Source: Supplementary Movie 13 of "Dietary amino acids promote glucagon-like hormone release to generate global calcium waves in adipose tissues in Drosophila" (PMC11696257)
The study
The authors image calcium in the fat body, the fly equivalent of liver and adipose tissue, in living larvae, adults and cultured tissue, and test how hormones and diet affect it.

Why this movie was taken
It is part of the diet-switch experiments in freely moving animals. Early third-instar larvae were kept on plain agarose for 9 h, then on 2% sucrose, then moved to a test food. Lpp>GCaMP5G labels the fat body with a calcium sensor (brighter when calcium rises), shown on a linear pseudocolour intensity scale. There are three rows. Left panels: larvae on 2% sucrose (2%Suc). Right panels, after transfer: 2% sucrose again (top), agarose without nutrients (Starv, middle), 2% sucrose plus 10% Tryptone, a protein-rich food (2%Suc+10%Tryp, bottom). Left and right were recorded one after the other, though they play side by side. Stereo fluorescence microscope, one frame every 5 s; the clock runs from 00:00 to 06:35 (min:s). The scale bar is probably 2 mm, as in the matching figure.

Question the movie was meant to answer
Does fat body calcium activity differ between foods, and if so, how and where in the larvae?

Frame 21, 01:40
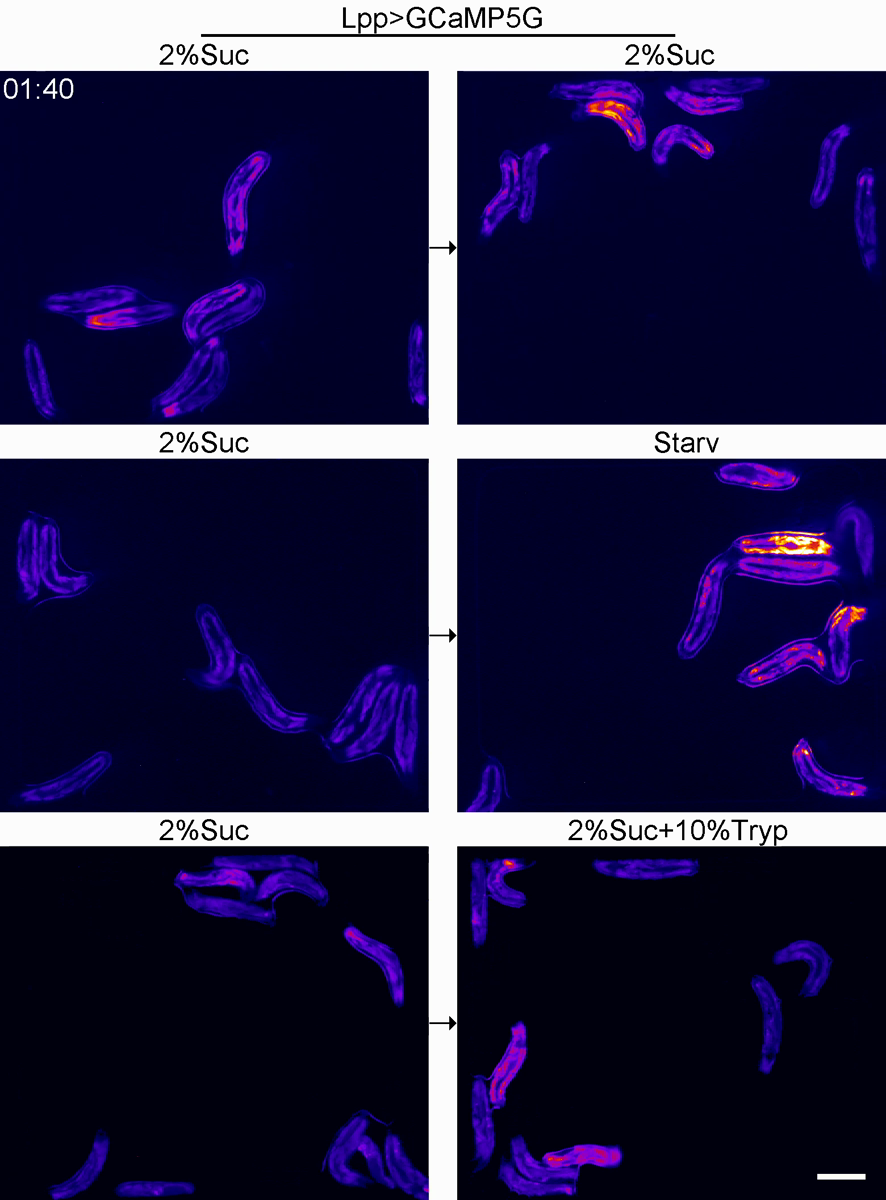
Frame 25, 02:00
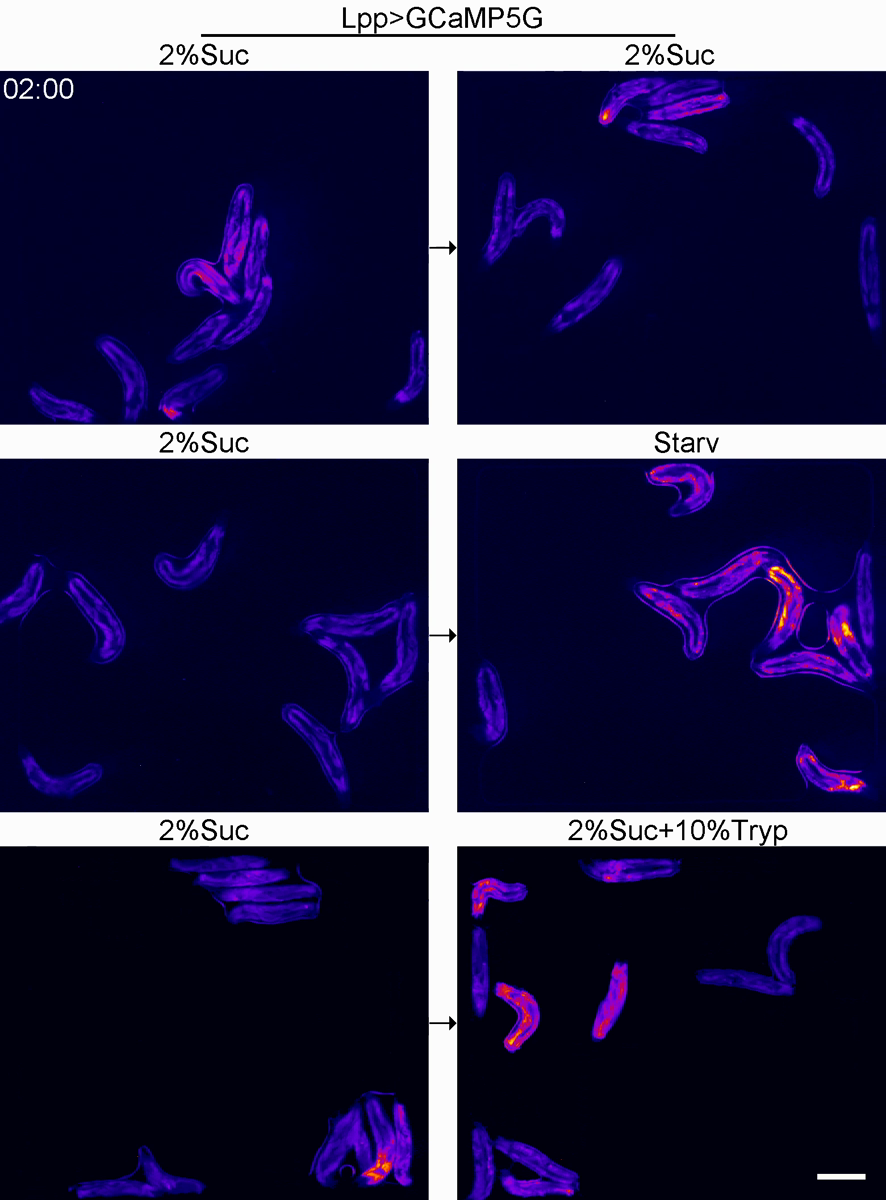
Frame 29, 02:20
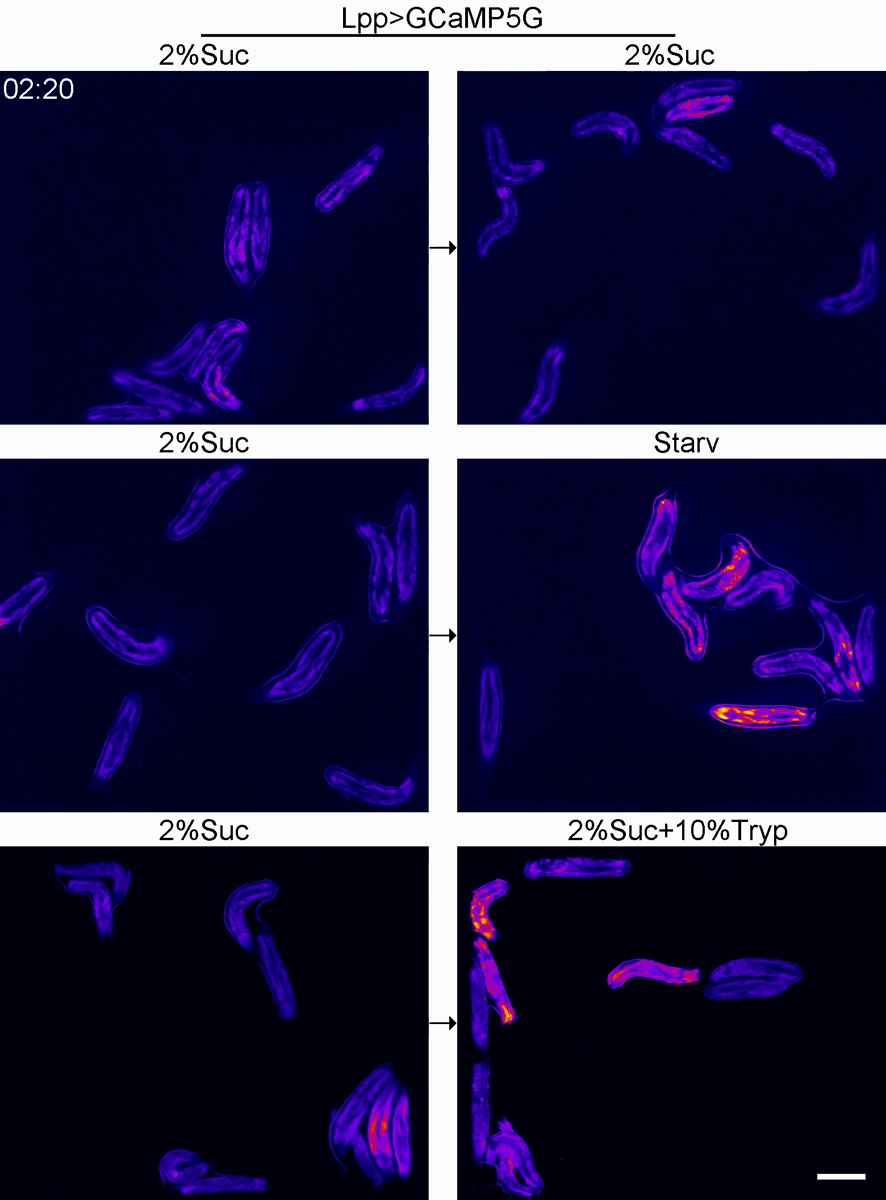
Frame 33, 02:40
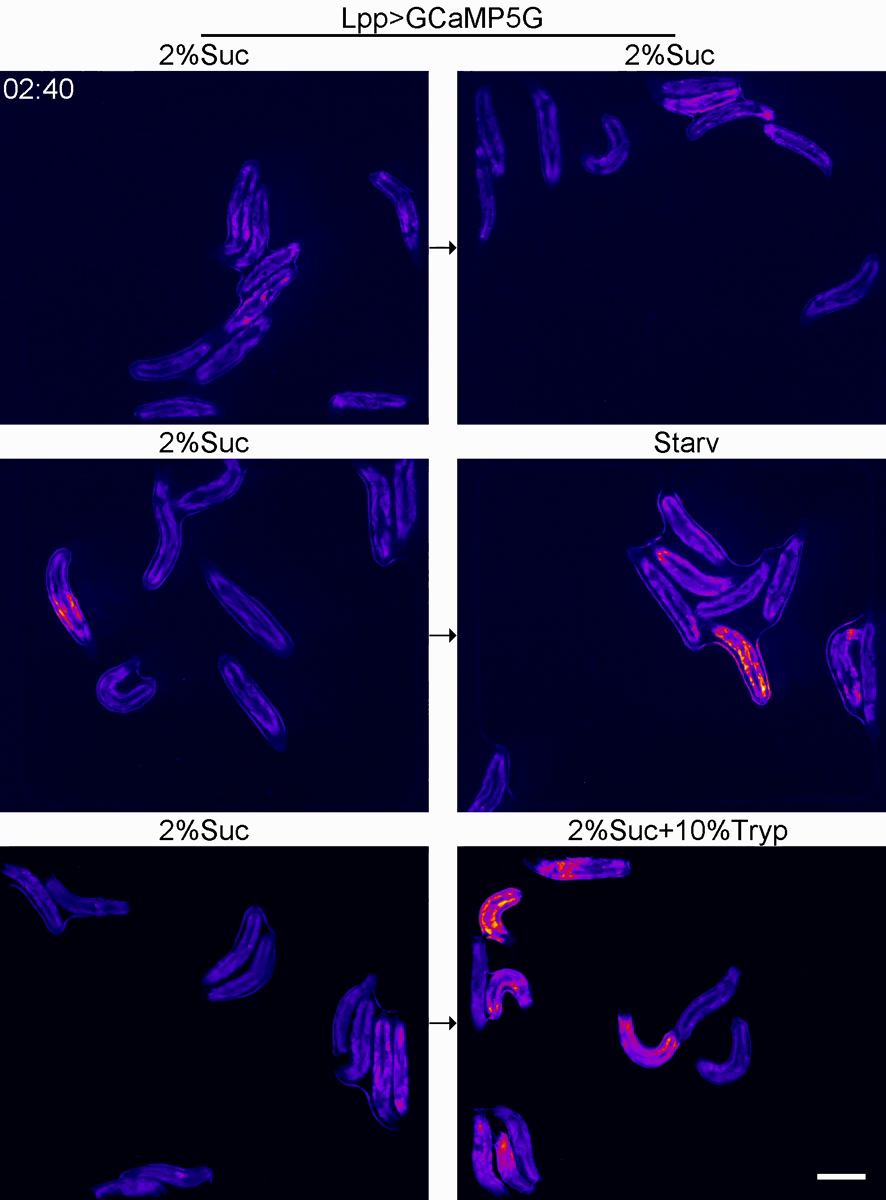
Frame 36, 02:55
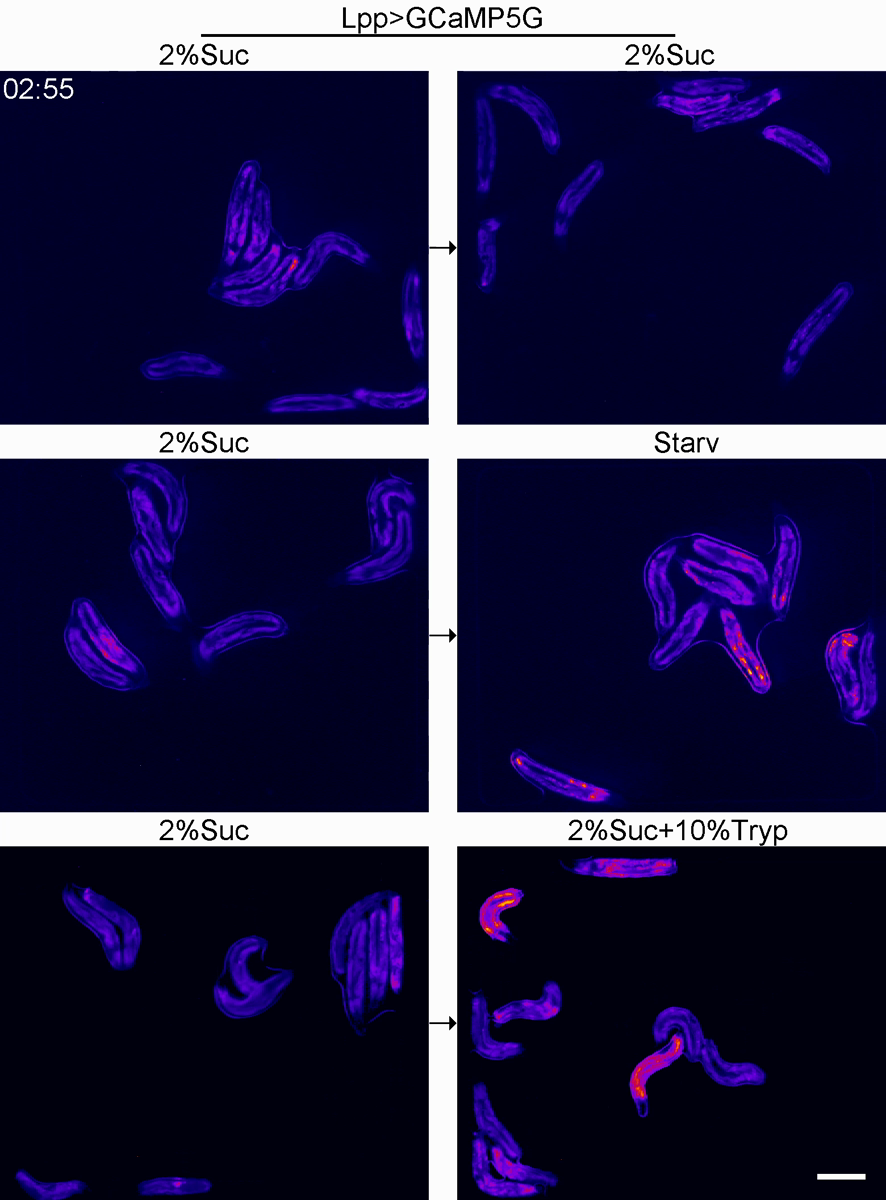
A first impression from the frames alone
Protein-fed plateau: one larva appears to hold raised calcium along its body for minutes. An apparently single crawler is raised along most of its length from about 01:50 through 02:55 in the open, and at 03:20-04:30 near the side cluster, through bending and straightening. Starved responses instead rise and clear end to end within tens of seconds. This looks like a second mode, a tonic state rather than a wave. Prolonged AKH secretion, another nutrient signal, or slowed calcium clearance could each cause it (inference). Identity across crowded frames is inferred, and sensor level or body thickness could differ between animals.

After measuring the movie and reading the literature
One protein-fed larva stays bright for minutes
One fly larva on protein-rich food, out of roughly ten in view, kept its fat tissue about twice as bright as resting animals for at least 2 min 45 s with no visible wave; whether this is a calcium plateau or simply a brighter animal could not be tested.

The test that would settle this, a red-normalised trace of the same larva or its brightness before transfer, could not be run. What follows is therefore an observation in one animal, without a tested cause.

Fat body calcium in hungry larvae usually travels as a wave from head to tail. The first reader saw one animal on sucrose plus tryptone that seemed to stay lit. It did. Larva A, one of roughly ten in view, was raised in 33 of 33 frames from 01:35 to 04:15, in the open, along the wall and into the side cluster. Its mean stayed at 56-68, about twice the resting level near 29. Each third of the body varied 6-9% and none returned to rest. A neighbour on the same food rose from 37 to 77 and fell to 32, so the measure can see a fall. No onset or end was seen, and A is lost in a heap after frame 55.

Is it a tonic calcium mode? Cannot tell. A simply brighter larva would look the same. Before transfer, 1 of 159 isolated larva-frames was this bright, and in 47 of 80 frames no patch reached 55. That speaks against a permanently bright animal, but not all larvae were isolated or certainly in view.

Is it special to protein? The counts disagree. In this movie, over half the body was raised in 22 of 219 tryptone larva-frames and 0 of 202 starved ones, though about 18 of the 25 brightest tryptone cases come from two animals. In Movie 4, 48% of 133 starved larva-frames were at a comparable display level, against 1 of 243 in AkhR-null. Yet only 1 of its 6 longest tracks stayed high for 165 s or more; it varied two-fold and may be touching larvae. Movie 4 shows that whole-body elevation happens in starvation; it does not reproduce A's flat plateau.

The source offers a mechanism: tryptone keeps AKH cells active, the fat body does not adapt to AKH, and lingering AKH is predicted to give continuous random waves. My best reading, inferred and at about 45%, is persistent AKH drive with out-of-step cells. Against it, A is smooth, its pattern partly persists, and the authors say all-cell elevation is not seen in vivo.

Figure 6, which plots this experiment, shows averages over larvae. What is left as new beyond the source is one flat single-larva record. Wave-to-tissue-wide transitions are known in wing discs. The deciding check is the single-larva mRuby3-normalised trace, if that channel was recorded.

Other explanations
1. Constitutively brighter larva (more sensor, thinner or younger body, damaged tissue), about 30%.
For: flat signal, no onset or end, partly persistent pattern, no reference channel shown.
Against: before transfer 1/159 isolated larva-frames reached 55, and the brightest local patch was below 55 in 47/80 frames while A's local peak was 58-79. The other 33/80 frames did contain a patch at that level. Not every larva was isolated or certainly in view. A's area, about 1500-1750 px in clean frames, is not unusual.

2. Genuine tonic calcium in all cells (slow clearance or another nutrient signal), about 15%.
For: smooth, whole-length signal; SERCA knockdown gives sustained elevation; >half-body elevation 22/219 on tryptone versus 0/202 starved, though mostly from two animals.
Against: neighbour C on the same food falls from 77 to 32 in about 65 s, so slow clearance is not general; AkhR loss removes the average response.

3. Successive waves blurred by 5 s sampling, about 6%. Against: all three thirds stay up in 33/33 frames.

4. Conflated identities, about 4% for frames 20-52; high after 55.

Bleaching, saturation and repeated frames do not explain it: no downward trend, values far below 255, and no identical successive frames. Focus and body thickness were not measured separately.

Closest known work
PMC11696257 (source, opened) is the nearest. Same: tryptone-triggered, AKH-receptor-dependent rise in fat-body calcium, with a sustained average. Left as new: one tryptone larva with a flat whole-body level for at least 165 s, which is not described individually in the passages read.

PMC8601605 (opened, passages). Wing discs move from spikes through waves to global "fluttering" as stimulus rises. Same: wave fronts give way to tissue-wide activity. Differs: tissue, stimulus, gap-junction coupling.

PMC11213180 (preprint of the source) and PMC13376891 (AKH secretion and branched-chain amino acids): search listing only, not opened.

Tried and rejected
- Not runnable: ratiometric check, A's level before transfer, AkhR mutants on tryptone at single-larva level, other tryptone movies, per-cell cycling inside A.
- Automatic linking of bright regions: tracks swapped or broke at contacts, so durations are rough.
- The brightest-patch trace in the top-left panel was contaminated by the clock text.
- Head-tail cross-correlation in A gave no consistent lag.
- Following A past frame 55 failed. A bright larva at the top wall later could be A, which would lengthen the plateau and favour a permanently bright animal.
- Claim withdrawn: that Movie 4 shows minutes-long plateaus to be general in starved larvae. Only 1 of its 6 longest tracks supports it, with possible merging.
- One AkhR-null object in Movie 4 read 34-56, above the usual 27-37; not resolved.

